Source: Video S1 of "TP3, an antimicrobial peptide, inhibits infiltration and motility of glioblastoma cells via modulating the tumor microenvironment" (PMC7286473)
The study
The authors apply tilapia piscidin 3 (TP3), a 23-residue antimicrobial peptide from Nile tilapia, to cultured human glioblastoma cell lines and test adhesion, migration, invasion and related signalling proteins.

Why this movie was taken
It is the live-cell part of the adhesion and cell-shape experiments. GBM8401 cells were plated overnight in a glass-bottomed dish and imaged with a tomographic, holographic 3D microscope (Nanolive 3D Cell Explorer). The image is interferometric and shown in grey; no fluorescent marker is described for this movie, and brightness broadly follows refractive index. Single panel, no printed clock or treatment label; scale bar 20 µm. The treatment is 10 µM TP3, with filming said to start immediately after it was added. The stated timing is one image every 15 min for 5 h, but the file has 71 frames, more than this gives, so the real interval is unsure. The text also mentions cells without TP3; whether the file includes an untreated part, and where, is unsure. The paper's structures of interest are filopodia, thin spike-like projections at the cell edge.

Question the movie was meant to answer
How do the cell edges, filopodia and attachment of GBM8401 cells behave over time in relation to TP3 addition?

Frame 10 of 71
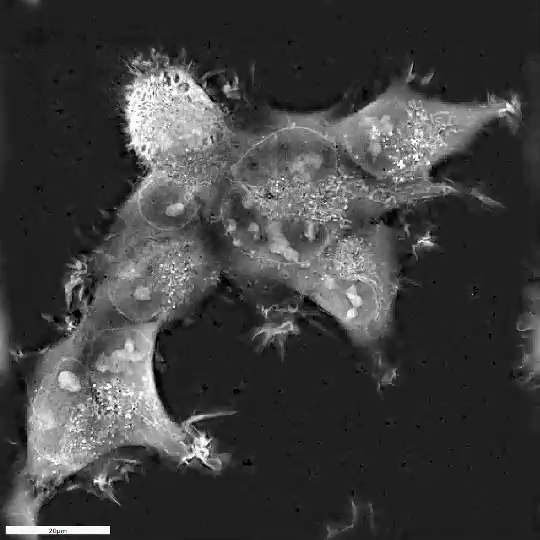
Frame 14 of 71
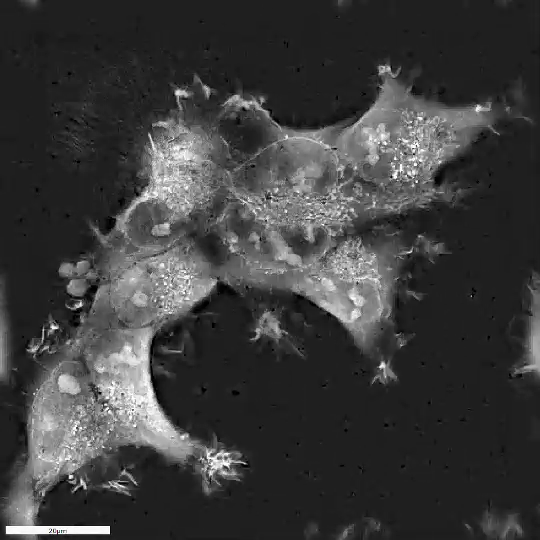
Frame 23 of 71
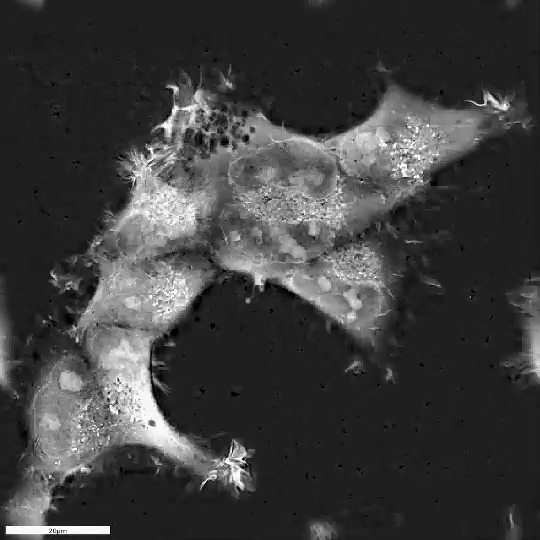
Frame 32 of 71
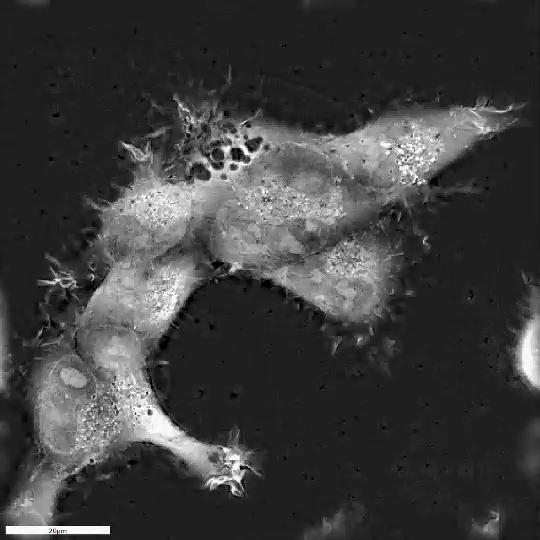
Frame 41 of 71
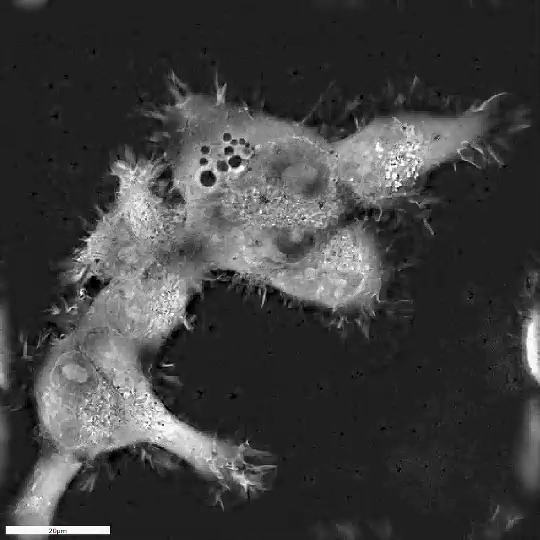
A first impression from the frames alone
A burst of fluid uptake starts where a neighbour has just left. Seen: the upper-left cell leaves the imaged layer around frames 13-17. The central cell's sheet moves into that place, and within a few frames goes from a few dark spots to a crowded cluster behind bright ruffles. The rest of the same cell stays almost free of large vacuoles. Inference: loss of contact, a newly free edge or material left by the departing cell may trigger local ruffling and macropinocytosis. A peptide injuring membrane uniformly would not readily explain so local an onset. One event cannot show causation.

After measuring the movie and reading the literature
Dark bubbles crowd one freed cell edge
In one event, after a brain-tumour cell pulled back, the facing edge of the cell beside it spread into part of the space and filled with about 20 to 30 dark bubbles that look like swallowed fluid; two other places where cells came apart gave no such burst, so loss of a neighbour is not shown to be the trigger.

What could not be tested comes first: there is no fluid tracer, no control movie and only one event, so neither uptake nor cause is shown. What is seen is a crowd of dark, round vacuoles forming in one corner of a glioblastoma cell soon after its neighbour pulled back.

The burst is real. A detector requiring a dark centre and a complete brighter ring finds 0-6 spots in that corner up to frame 19, 12 at frame 20 and 33 at 24, then 22-29 until frame 33, before they decline. Of eight boxes compared, only this one exceeds 11. Drift, splicing, brightness and saturation do not explain it.

The order of events needs correcting. The neighbour's outer body drops to background over frames 11-14, but its bright mass contracts to the lower left and blurs; it may not have left. Ruffles stood at the shared border in frames 5-10, before that. The border sheet thinned, refilled at frames 15-17, and the first vacuoles arose there, before the cluster spread over part of the vacated place.

The best explanation is macropinocytosis at an advancing ruffled lamella that had gained room. The vacuoles lie behind ruffles and are about 1.4-3 um across. At the lower process, which faced empty glass from the start, one vacuole appears behind a ruffle and moves about 12 um inward, so neighbour loss is not required. Nor is it enough: 0 of 2 other contact losses, and one tip retraction, gave a burst, though none formed a broad lamella.

Three measurements count against a simple story. Ruffle signal at the shared border did not rise after the retraction. The vacuoles show no measured coarsening, so merging is withdrawn. The lower process has a similar ruffle signal but few vacuoles, so ruffling alone does not set the number. Uniform peptide injury fits the localisation poorly, but TP3 raising ruffling in general cannot be excluded.

The paper describes only edge extension and collapse; Fig. 1, Fig. S1, the graphical abstract and both supplements show no such cluster. Ruffles are known to stop on contact. The nearest opened report is macropinocytosis after splitting of adjacent endometrial cancer cells, with a ligand and without ruffles. What remains new is a single sequence in one cell: a new case of a known kind, with a specific trigger at about 7%.

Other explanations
1. Coincidence with an edge that already ruffled (about 40%). FOR: ruffles before retraction and no rise after it; single vacuoles at the lower process, which faced empty glass from frame 1; spots at the retracting cell's own edge in frames 6-11. AGAINST: none of the other 7 boxes reaches the front count (11 or fewer versus 34).
2. Contact loss or left-behind material as a specific trigger (about 7%). FOR: retraction at frames 11-14, burst from 20. AGAINST: 0 of 2 other contact losses gave a burst: slit between right and lower-right cells from about frame 34 (box mean 3.1 before, 5.0 after, 4.1 late; maximum 8 at frame 1) and the left gap from about 44 (3.3, 5.3, 3.7). The right-cell tip retraction at frame 45, a free edge and not a contact loss, also gave none (0.9, then 0.4). These edges made no broad lamella, so they are imperfect controls. No debris uptake or neighbour death was seen.
3. Peptide effect (about 10%). FOR: TP3 present by the caption; viability about 78% at 10 uM, 24 h. AGAINST: vacuoles are confined to one corner. General stimulation of ruffling by TP3 cannot be excluded without a control.
4. Overlapping ruffles or holes in a thin sheet in one optical layer (about 8%). FOR: irregular patches at frames 24-28; no measured growth. AGAINST: round dark bodies persist beside the nucleus to about frame 65.

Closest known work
Nearest: PMC9599675 (opened). Endometrial cancer cells: macropinocytosis follows temporary splitting between adjacent cells, with many macropinosomes at 2 h, gone by 3 h. Differs: LSR ligand, confluent monolayer, no ruffles or protrusion; here an edge with prominent ruffles is freed. What is left as new: only the single sequence neighbour retraction, re-advance, clustered vacuoles in an unlabelled glioblastoma island.
PMC11507850 (opened): review; contact with another cell stops ruffles. Predicts ruffling at a freed edge, but reports no vacuole burst.
PMC9306097 (opened): U373-MG glioblastoma, dextran-positive 1-3 um vacuoles under trehalose; drug induced over 18-72 h and evenly spread.
PMC8236918 (opened): RAC1 ruffles fold into macropinosomes, 0.4-2.9 um; no neighbour loss.
PMC7048872 (opened): uptake of necrotic debris; relevant only if the neighbour died, not shown.
PMC6406555 (opened): TP4 in glioblastoma; searched words gave nothing on vacuoles or ruffles.
PMC8355319 (abstract only): most macropinosomes form by ruffle collision.

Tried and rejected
First black top-hat detector picked up junction shadow; replaced by the closed-ring detector, whose non-front counts are still mainly texture. Claim that vacuoles coarsen and merge: tested and dropped. Claim that retraction raised ruffling at the border: tested, not supported. Whether the neighbour detached: fringe noise inconclusive, already high in frames 1-4. Debris uptake: none identifiable by eye. No rates in minutes, because 15 min for 5 h gives 21 images, not 71. Searches for uptake at newly freed edges found no direct match in open titles and abstracts.

